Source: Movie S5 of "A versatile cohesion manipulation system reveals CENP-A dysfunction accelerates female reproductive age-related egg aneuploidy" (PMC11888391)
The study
The authors made knockin mice in which REC8, a meiosis-specific cohesin subunit that helps hold chromatids together, carries an FKBP12(F36V)-mClover3 tag. The drug dTAG-13 targets the tagged protein for destruction. They use this to study how chromosome cohesion relates to chromosome errors in eggs.

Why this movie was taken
It is the solvent control for dTAG-13. A living metaphase II-arrested egg, matured in vitro from a REC8-FKBP12(F36V)-mClover3 mouse oocyte, is treated with DMSO only. Chromatids are labelled with H2B-mScarlet (grey); no other marker is shown. Single panel, confocal time lapse; probably a projection of a z-stack, but this is not stated. The printed clock runs from 0 to 200 min over 41 frames, about 5 min apart; 0 min is the start of imaging. Scale bar 10 µm.

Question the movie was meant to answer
How are the chromatids arranged in a control egg, and does their arrangement change over time?

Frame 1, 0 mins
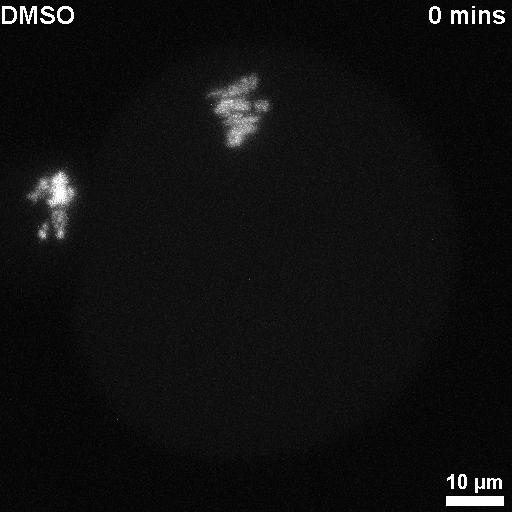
The system is a mouse egg arrested at metaphase II, where it would normally wait for fertilisation. It has completed meiosis I and should carry 20 chromosomes, each a pair of sister chromatids held together mainly by REC8 cohesin near the centromeres. Work in other mouse oocytes shows that shugoshin–PP2A protects this pool from separase during anaphase I, while EMI2 then restrains the APC/C, keeping separase inhibited. Sister kinetochores attach to opposite spindle poles, so cohesion must resist the spindle's pull. The experiment asks whether chromatids stay paired and aligned when tagged REC8 is left intact; dTAG-13 would destroy it, whereas DMSO should not.

The egg now holds its chromosomes near the cortex, in a loose band about 12 µm long. H2B-mScarlet resolves several rod-like bodies lying across the band, with one small mass toward one side, so alignment is good but not tight. The band runs inward from the cortex, which suggests an edge-on plate on a spindle parallel to the surface, although spindle and REC8 are not shown. The brighter, irregular cluster just outside the egg's faint outline is almost certainly first polar body chromatin, evidence that meiosis I has finished. Individual sister pairs cannot be confirmed here.

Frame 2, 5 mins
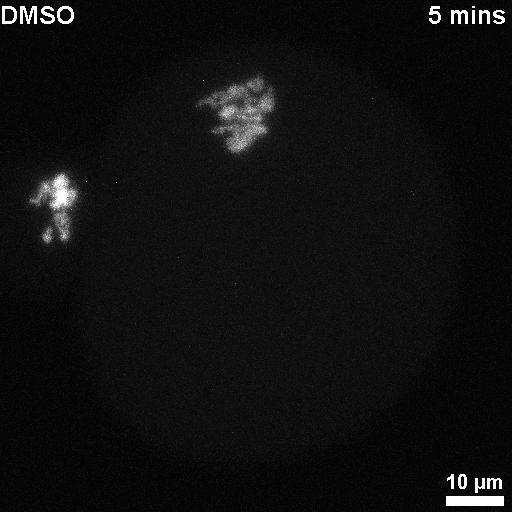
The egg's chromosomes are shifting within the metaphase II figure, but the egg shows no sign of entering anaphase. The band widens from about 11 to 14 µm across while keeping nearly the same length, and the chromosomes still form one group rather than two separating sets. The rod nearest the cortex now reaches further out on one side, a thin tip projects below it, and the formerly separate small mass has become continuous with its neighbours.

The polar body chromatin keeps almost the same shape and moves only slightly, so whole-egg drift cannot explain the change. Either spindle microtubules are shifting individual chromosomes, or the spindle has tilted so that more of the plate shows. The second option makes my earlier edge-on reading less secure. A broader band alone is therefore not evidence of cohesion loss, since single chromatids cannot be told from pairs here.

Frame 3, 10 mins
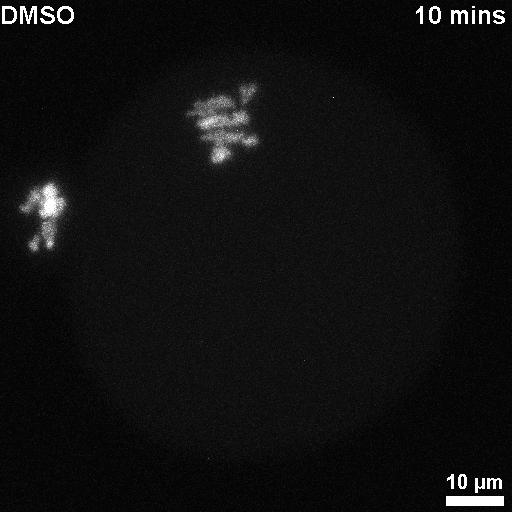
The egg remains in metaphase II, and its chromosomes are now easier to tell apart. The blurred group has resolved into three roughly parallel bars, each about 8–10 µm long, with a rounded mass at the inner end and a small body set apart at the cortical end. They still form one group, with no split into two sets moving poleward.

The parallel bars suggest a shared orientation imposed by the spindle, probably along its axis. Some carry a separate lobe at one end, which could be a sister or merely a neighbouring chromosome. Five or six bodies cannot account individually for 20 chromosomes, so many must overlap or lie out of view. The new gaps could therefore come from chromosome movement, spindle rotation or a change in the depth sampled, and do not show cohesion loss. The outlying cortical body could be poorly aligned, but its chromatid number is unknown.

The polar body chromatin keeps its shape and shifts in nearly the same direction, so most of the group's displacement is whole-egg movement.

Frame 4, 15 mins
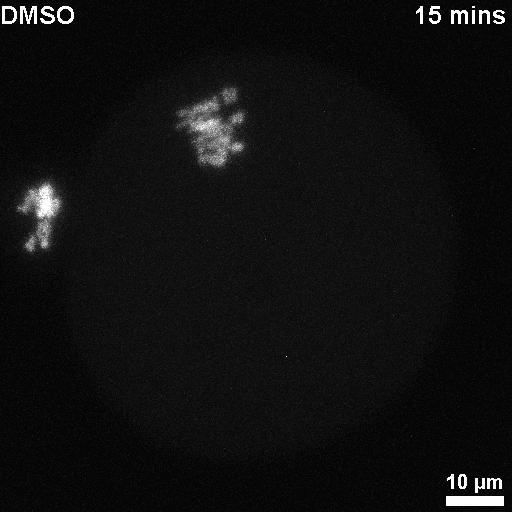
The egg stays arrested in metaphase II while its chromosomes rearrange again within one group. Toward the inner end, the separate lower bar and rounded mass have blended into a broad block. The small cortical body moves about 3 µm and now lies almost in line with the outer bar, while the polar body chromatin shifts by less than 1 µm and keeps its shape. Whole-egg drift therefore explains only part of this movement. Spindle rotation, which would make neighbouring chromosomes overlap differently, fits well, but individual chromosome movement is also possible.

The cortical body now looks less like a misaligned outlier, because it forms a row with two other small lobes on the side facing away from the polar body. The middle lobe has a clearer gap from its bar. That could be a sister parting, but a neighbouring chromosome coming into view is equally plausible. No matching row leaves on the opposite side, so this is not anaphase, and cohesion loss remains unproven.

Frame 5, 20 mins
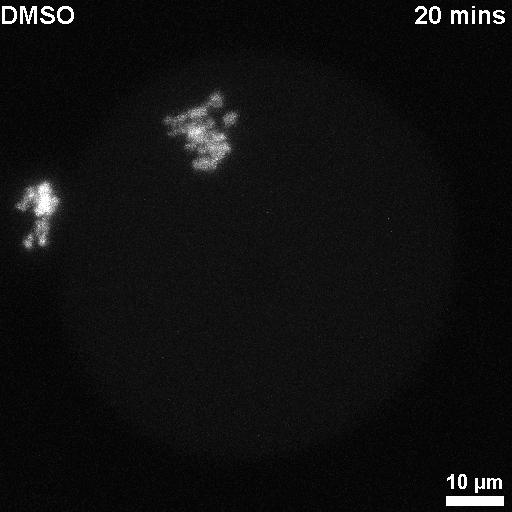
The egg remains arrested in metaphase II, and its chromosomes have moved mostly as one unit, about 2 µm toward the polar body. The polar body chromatin shifts only about 0.3 µm, so the spindle has probably slid or turned within the egg. In other mouse eggs, actin and the flows it drives help position the spindle beneath the cortex, but neither is visible here.

The row of three lobes noted at 15 minutes has not lasted. The cortical body now touches the end of the outer bar and the innermost lobe has merged into the group, so those two gaps were probably changes in overlap or viewing angle, not sisters parting. The middle lobe alone stays detached, having moved only about 1.3 µm and lagged behind the rest. It could be a poorly aligned chromosome or a single chromatid. Nothing moves off as an opposing set, so there is still no sign of anaphase or general cohesion loss.

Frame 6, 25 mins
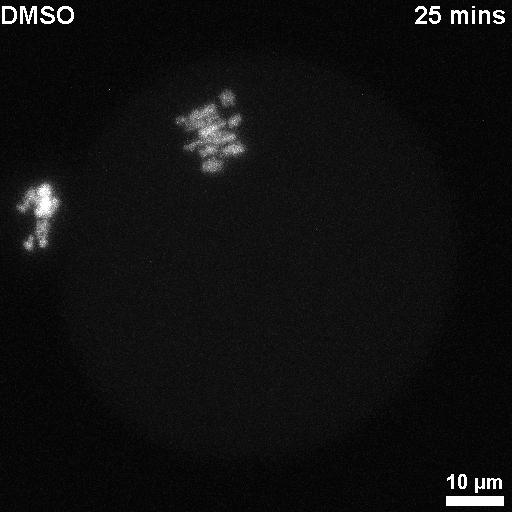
The egg stays in metaphase II, and its chromosomes swing back about 1–2 µm away from the polar body, undoing much of the previous shift. The polar body chromatin hardly moves, so the egg itself has not drifted. A back-and-forth movement like this suggests a spindle that rocks or slides at its anchorage rather than one migrating steadily, although the spindle is unlabelled.

The chromosomes now resolve into short, roughly parallel rods, with the cortical body and the inner rounded mass standing apart at opposite ends of the band. The cortical body's gap has closed and reopened within ten minutes, which fits changing overlap or small chromosome movements better than progressive loss of cohesion. The middle lobe again moves less than its neighbours, but this time its gap narrows, so it is not steadily escaping. The rods still form one plate-like group with no opposing sets, so there is no anaphase. Sister pairing remains unresolved.

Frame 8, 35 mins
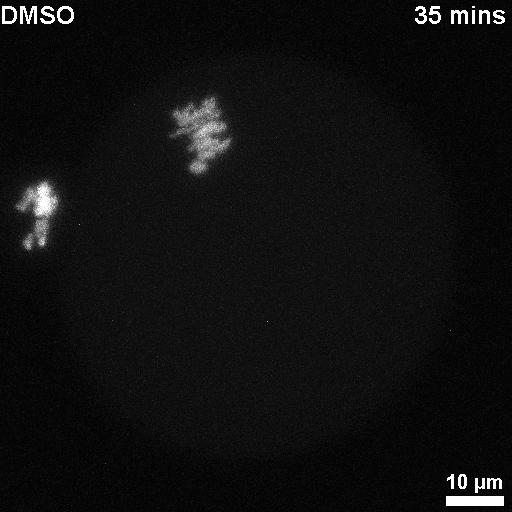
The egg stays in metaphase II, and its chromosomes gather into a more continuous plate before moving together toward the polar body. The cortical body joins the outer bar by 30 minutes and remains joined at 35. The middle lobe also stops being separate by 30 minutes, and at 35 the inner rounded mass touches the group, with only a narrow neck between them. The whole figure then moves about 1.5 µm, mostly after 30 minutes, while the polar body chromatin barely shifts. This second swing in that direction supports a spindle rocking or sliding within the egg.

Renewed alignment by spindle microtubules could close these gaps, but a turn of the spindle that overlays neighbouring chromosomes could look the same. Either way, the middle lobe is not steadily escaping, which weakens the case for a lost chromatid. Thin tips and rods still project on both sides, but no opposing sets form, so this is not anaphase. Merging does not prove that sisters remain paired.

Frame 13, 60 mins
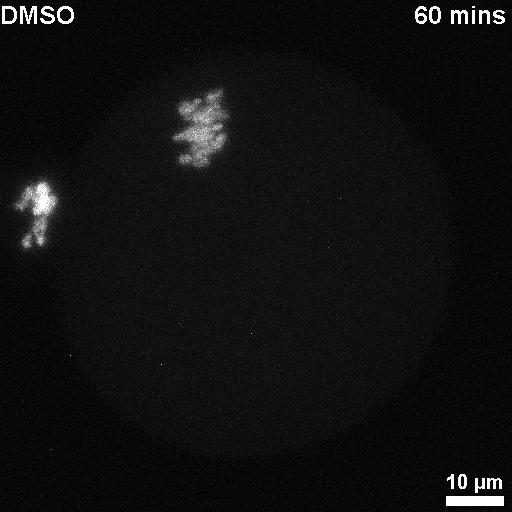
The egg holds its metaphase II arrest through the first hour, and its chromosomes first tighten into a narrower plate and then loosen a little. The group is about 10 µm across at 35 minutes, only 8–8.5 µm at 40 and 50, and about 9 µm at 60, while its length stays near 13 µm. Spindle microtubules drawing chromosomes to the equator would narrow the plate in this way, although a turn toward an edge-on view could add to it. General cohesion loss would be expected to let single chromatids scatter along the spindle, so this outline fits intact cohesion, though it does not resolve sister pairs.

Within the group, the inner rounded mass loses its neck by 50 minutes and is part of a broad inner end at 60, so it was probably never a lost chromatid. Two rods reach out on the side away from the polar body at 45 minutes but no longer project that far at 50. Such brief excursions fit chromosomes shifting under spindle pull, or a turn of the spindle changing their overlap. The group also keeps rocking by about 1–1.5 µm beside nearly stationary polar body chromatin, which supports a mobile spindle without net escape of chromosomes.

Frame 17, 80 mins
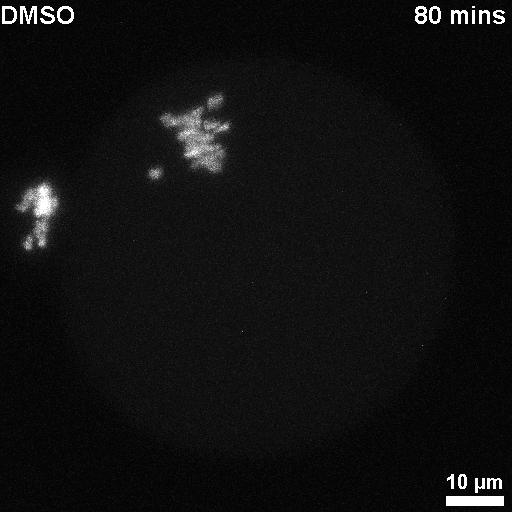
The egg stays arrested in metaphase II, but one small chromatin body leaves the plate toward the polar body side. It probably comes from the lobe at the inner end at 60 minutes. It is separate by 65 and stays so, with its gap to the plate widening from about 2 to 4–5 µm by 80 minutes. The body travels nearly 6 µm, while the main group shifts only about 1–1.5 µm and the polar body chromatin barely moves. Rocking or drift alone therefore cannot explain the escape.

The body may be moving poleward on spindle microtubules, as a single chromatid after local cohesion loss or as a whole chromosome with faulty attachment. Its compact, roughly 2.5 µm shape cannot decide, and no partner persists as a separate body on the opposite side. My earlier dismissal of a lost chromatid at the inner end now looks premature.

The cortical body also separates at 80 minutes, but its gap has closed before. The remaining plate holds together, so a limited defect in this control egg fits better than general cohesion loss or anaphase.

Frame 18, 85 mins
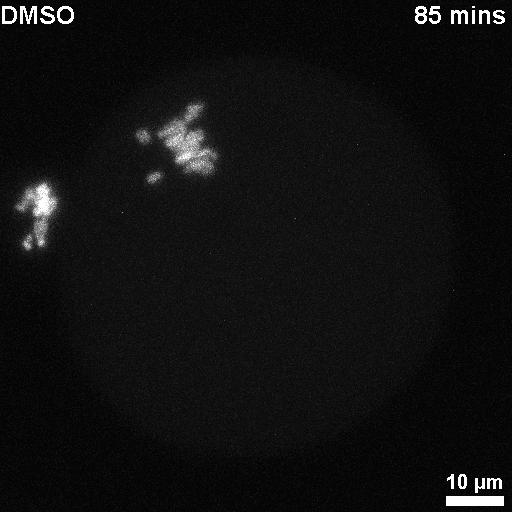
A second chromatin body now breaks away from the plate while the egg stays in metaphase II. The projection near the cortical end at 80 minutes is probably its source. This body has moved about 5 µm toward the polar body and lies only about 1 µm from the plate. The plate shifts about 2 µm the same way and its cortical end swings furthest, so the spindle has probably tilted, but tilt does not fully account for the new gap.

The first escaper stays almost still, and its gap narrows to about 3 µm because the plate moves toward it. It is therefore not steadily climbing to a pole.

Both bodies are small and lie on one side. They could be chromatids from weakly held chromosomes or whole chromosomes with faulty attachments. No partner stands apart opposite, where the projecting rod has instead merged back, so sister separation is unproven. The cortical body nearly rejoins, so its earlier gap was transient. One more brief excursion remains possible for the new body.

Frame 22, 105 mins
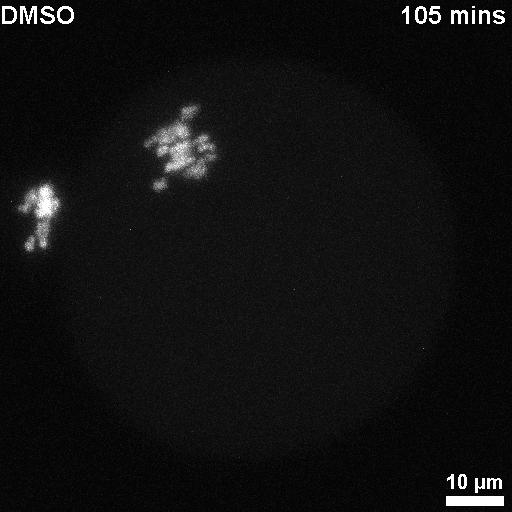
The egg remains in metaphase II, but its chromosomes make excursions on both sides of the plate, and most of these reverse. The second escaper regains contact with the plate by 95 minutes and is absorbed into its edge by 100. Meanwhile a two-lobed body pushes out opposite, stands about 1 µm clear at 100, and rejoins by 105. Such returns fit chromosomes still being realigned by spindle microtubules. A rotating spindle could open and close some of these gaps, but hardly both sides' excursions alone.

The two bodies could be sisters, but nothing links them, and no two sets move apart, so this is not anaphase. The first escaper alone stays at the rim and hardly moves, while the plate comes to it: their gap nearly closes at 90 minutes, reopens to about 1–1.5 µm at 95, and is under 1 µm at 105. It remains the best candidate for a lost chromatid or wrongly attached chromosome, although it is now almost back in contact.

The group is now rounder and splits into many small lobes, either scattering slightly or tilting to show more of its face. The stable outline I cited at 60 minutes as fitting intact cohesion no longer holds.

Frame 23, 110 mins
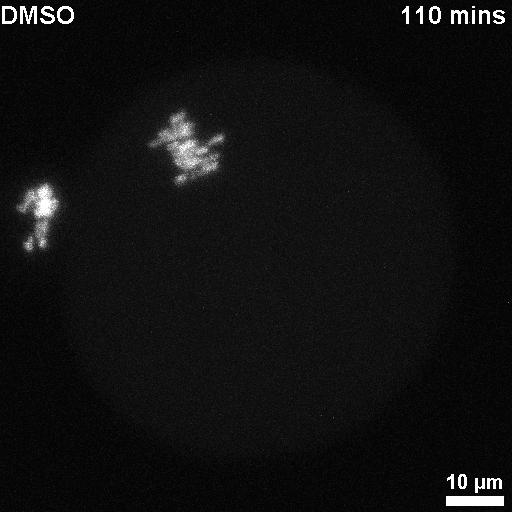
The egg stays in metaphase II, and its first escaper, apart since 65 minutes, appears to rejoin the plate. It travels nearly 4 µm away from the polar body and now touches the inner edge, joined to a neighbouring lobe by faint chromatin. The cortical body swings the opposite way and also rejoins, while the polar body chromatin hardly moves. These opposed shifts suggest that the plate has turned, but the escaper also ends about 2 µm closer to its centre, so renewed congression on spindle microtubules probably contributes.

This weakens my claim that the escaper was lost, though single chromatids can also wander back towards the spindle equator, so its return does not prove intact cohesion. The chromosomes again form parallel bars in a narrower band, so the rounder, lobed shape at 105 minutes was at least partly tilt or temporary scatter. One rod now projects about 2.5 µm further on the side away from the polar body, still attached. No opposing sets form.

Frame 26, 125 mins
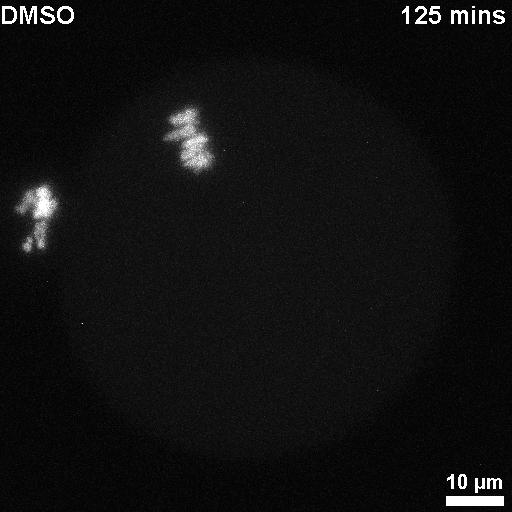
The egg stays in metaphase II and its chromosomes draw into their tightest plate so far, with every body now in one group. The figure narrows steadily, from about 13 to 9 µm across, and shortens slightly, while the polar body chromatin barely changes. The rod projecting away from the polar body is pulled in by 115 minutes. The rod on the opposite side shortens more slowly and still sticks out slightly at 125.

Projections retracting at different times favour spindle microtubules drawing individual chromosomes to the equator, although a turn toward an edge-on view would also narrow the plate.

The first escaper blends into the inner end by 115 minutes and does not reappear. Its return does not tell us what it was. A whole chromosome could have corrected its attachment, but a single chromatid could also have been carried back: in other mouse eggs with partly degraded REC8 and intact actin, about 62% of misaligned chromatids returned to the spindle equator within 3 hours (PMC9858517). The tight plate shows that the spindle can gather its chromosomes again, and neither pairing nor attachment is visible. A cleft crosses the plate between neighbouring parallel bars, so it does not mark anaphase.

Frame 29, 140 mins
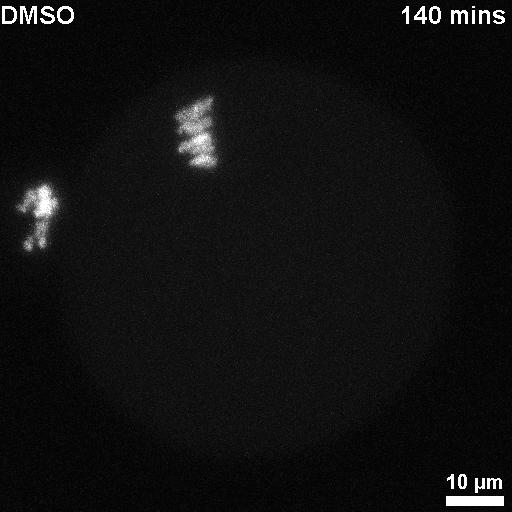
The egg stays in metaphase II and keeps all its visible chromosomes in a compact plate, so the realignment seen by 125 minutes has lasted another 15 minutes. The rod that still stuck out toward the polar body is drawn back almost flush. Small tips appear on the opposite side at 130 minutes, but none breaks free, which fits minor adjustments under spindle pull.

The plate then turns, mainly after 135 minutes: its cortical end swings about 1.5–2 µm away from the polar body, while its inner end and the polar body chromatin hardly move. The spindle is probably pivoting within the egg.

The chromosomes now form four parallel bars, each about 5–7 µm long. Mouse chromosomes are telocentric and lose arm cohesion in anaphase I, so sisters held at their centromeres can lie end to end across the plate. These bars fit that arrangement, but each must contain several overlapping chromosomes, so individual pairs remain unproven.

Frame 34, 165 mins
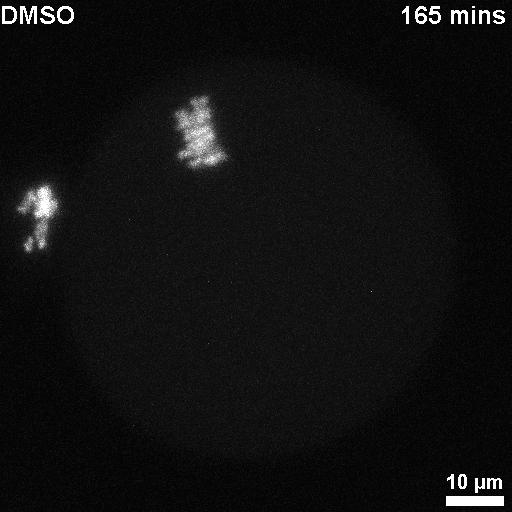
The egg stays in metaphase II, but its plate loosens again before partly tightening. A small chromatin body emerges at the inner end, facing the polar body, by 150 minutes, and a rod reaches about 2.5 µm out on the opposite side at 155. By 160 the body stands just under 1 µm clear, yet the rod has pulled back, and by 165 the body rejoins the plate.

Body and rod shift the same way by nearly 2 µm between 155 and 160 minutes, then partly return, while the plate's middle and the polar body chromatin hardly move. This fits chromosomes shuttling between opposing spindle pulls, perhaps even linked sisters, although local tilt is possible. Sisters driven steadily to opposite poles are not seen, but that does not exclude separation, because in other mouse eggs with partly degraded REC8 most single chromatids stay near the equator (PMC9858517).

My view of lasting realignment was premature: the plate widened from about 7 to 10 µm and is still nearly 9. The body arises where the first escaper merged, so the same chromosome may be straying again, but its identity cannot be traced.

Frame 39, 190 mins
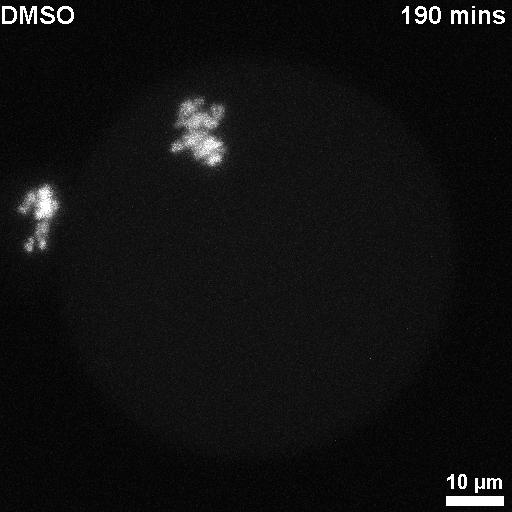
The egg remains in metaphase II, and its plate goes through another cycle of tightening and loosening. The body that rejoined at the inner end is nearly separate again at 170 minutes, reattaches by 175 and is drawn in by 180. The plate is narrowest at 175, about 7 µm across, then spreads to roughly 10 µm by 185, as rods push out on both sides. One inner rod facing away from the polar body pulls back by 190, while a more cortical rod there swings toward the cortex. All stay attached.

Repeated reversals fit chromosomes oscillating under opposing microtubule pulls. They do not settle whether every sister pair is intact, since single chromatids can also return to the equator. This restlessness is notable, because in other mouse eggs settled metaphase II chromosomes, even those with some faulty attachments, keep stable positions (PMC6680117). The inner half also tilts differently from the cortical half by 190, beside nearly unchanged polar body chromatin, so spindle turning or local rearrangement contributes. The notch between these halves runs roughly along the presumed spindle axis, not across it, so it is not anaphase. Sister pairs remain unresolved.

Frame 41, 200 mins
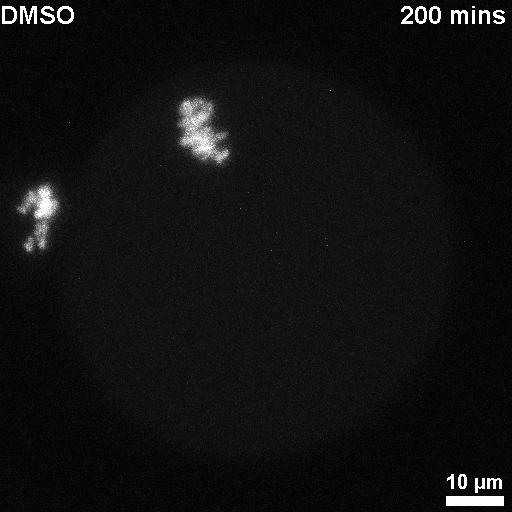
The egg ends the movie still in metaphase II, after one more chromosome strays and returns. The rod facing the polar body at 190 minutes becomes a barely separate body by 195, about 0.5 µm clear of the plate. By 200 it has apparently been drawn back in, while two short tips emerge opposite, near the inner end. The cortical rod on that side is also gone, leaving the cortical half about 6 µm wide. These halves shift in different directions beside unchanged polar body chromatin, so some spindle turning probably adds to microtubule-driven movement.

Over 200 minutes, the visible strays rejoin the group and no two sets part. The control plate is therefore restless but holds together, which fits REC8 still joining most sisters against the spindle's pull. Brief separation alone is a poor sign of cohesion loss, and return alone is a poor sign of intact cohesion; lasting scatter of many bodies would be more telling. Individual pairs were never resolved, so the bodies that left the plate may have been whole chromosomes or single chromatids.

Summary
A mouse egg waits for fertilisation in metaphase II, with EMI2 known to restrain the APC/C and so separase. Sister kinetochores should pull toward opposite spindle poles while centromeric REC8 cohesin resists. H2B-mScarlet shows chromatin only, so spindle, cohesin and sister pairs are inferred.

The egg kept its arrest for 200 minutes: no two chromosome sets parted. Its plate was loose and shifting for 35 minutes, tightened to about 8 µm across at 40–50, then some chromosomes strayed. One small body left the plate at 65 minutes, stood about 4 µm away at 80, nearly touched it at 90, and apparently rejoined at 110. A second broke away at 85 and was back by 100. The plate then narrowed to a compact figure at 125–140 minutes, loosened at 150–160 and 185–195, and ended as one group at 200. Microtubule pulls on individual chromosomes probably drove these reversible excursions. The plate also rocked and turned beside nearly still polar body chromatin, so a mobile spindle probably contributed.

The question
The movie answers this partly. The control egg arranges its chromatids mostly in one plate-like group, and the arrangement does change: it is loose at 0–20 minutes, has clear outliers at 80, is compact at 125, and is a single, slightly irregular group at 200. The visible strays return, so alignment is kept without lasting scatter. The study's dTAG-13 egg (Movie S6) differs clearly: many small bodies come off both sides of its plate, at least one stands apart in most frames, and two stay out to the end. The contrast fits REC8 holding most sisters together here. It does not prove it for every pair, because overlapping chromosomes, no kinetochore marker and an unstated projection method prevent counting. This egg may also be restless for a control: in the other DMSO egg (Movie S9) no body stood clear of the plate in 300 minutes.

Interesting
First, the stray body at 65–105 minutes moved out, stayed nearly still, then came back. It could be a whole chromosome correcting a faulty attachment, or a single chromatid. Its return does not decide, since about 62% of misaligned chromatids returned within 3 hours in other mouse eggs with partly degraded REC8 and intact actin (PMC9858517). It is no larger than the bodies set free in the dTAG-13 egg, about 2.3 by 1.7 µm, which makes a single chromatid a serious possibility; chromosomes differ in size, so I leave it open. Kinetochore and microtubule labels, with chromosome tracking in 3D, would distinguish them.

Second, the polar body chromatin kept almost the same lobed shape throughout, while the egg's chromosomes kept moving. The static shape is clear; the cause is a guess, perhaps a polar body without an active spindle, or one that is degenerating. Tubulin imaging and a viability dye would test this.

Third, the plate rocked by 1–2 µm, and at 135–140 minutes its cortical end swung while its inner end stayed. The spindle may be pivoting under actin-driven or microtubule forces. I am moderately confident of pivoting, but not of the force. Imaging tubulin and actin in 3D, then perturbing each mildly, would test this.

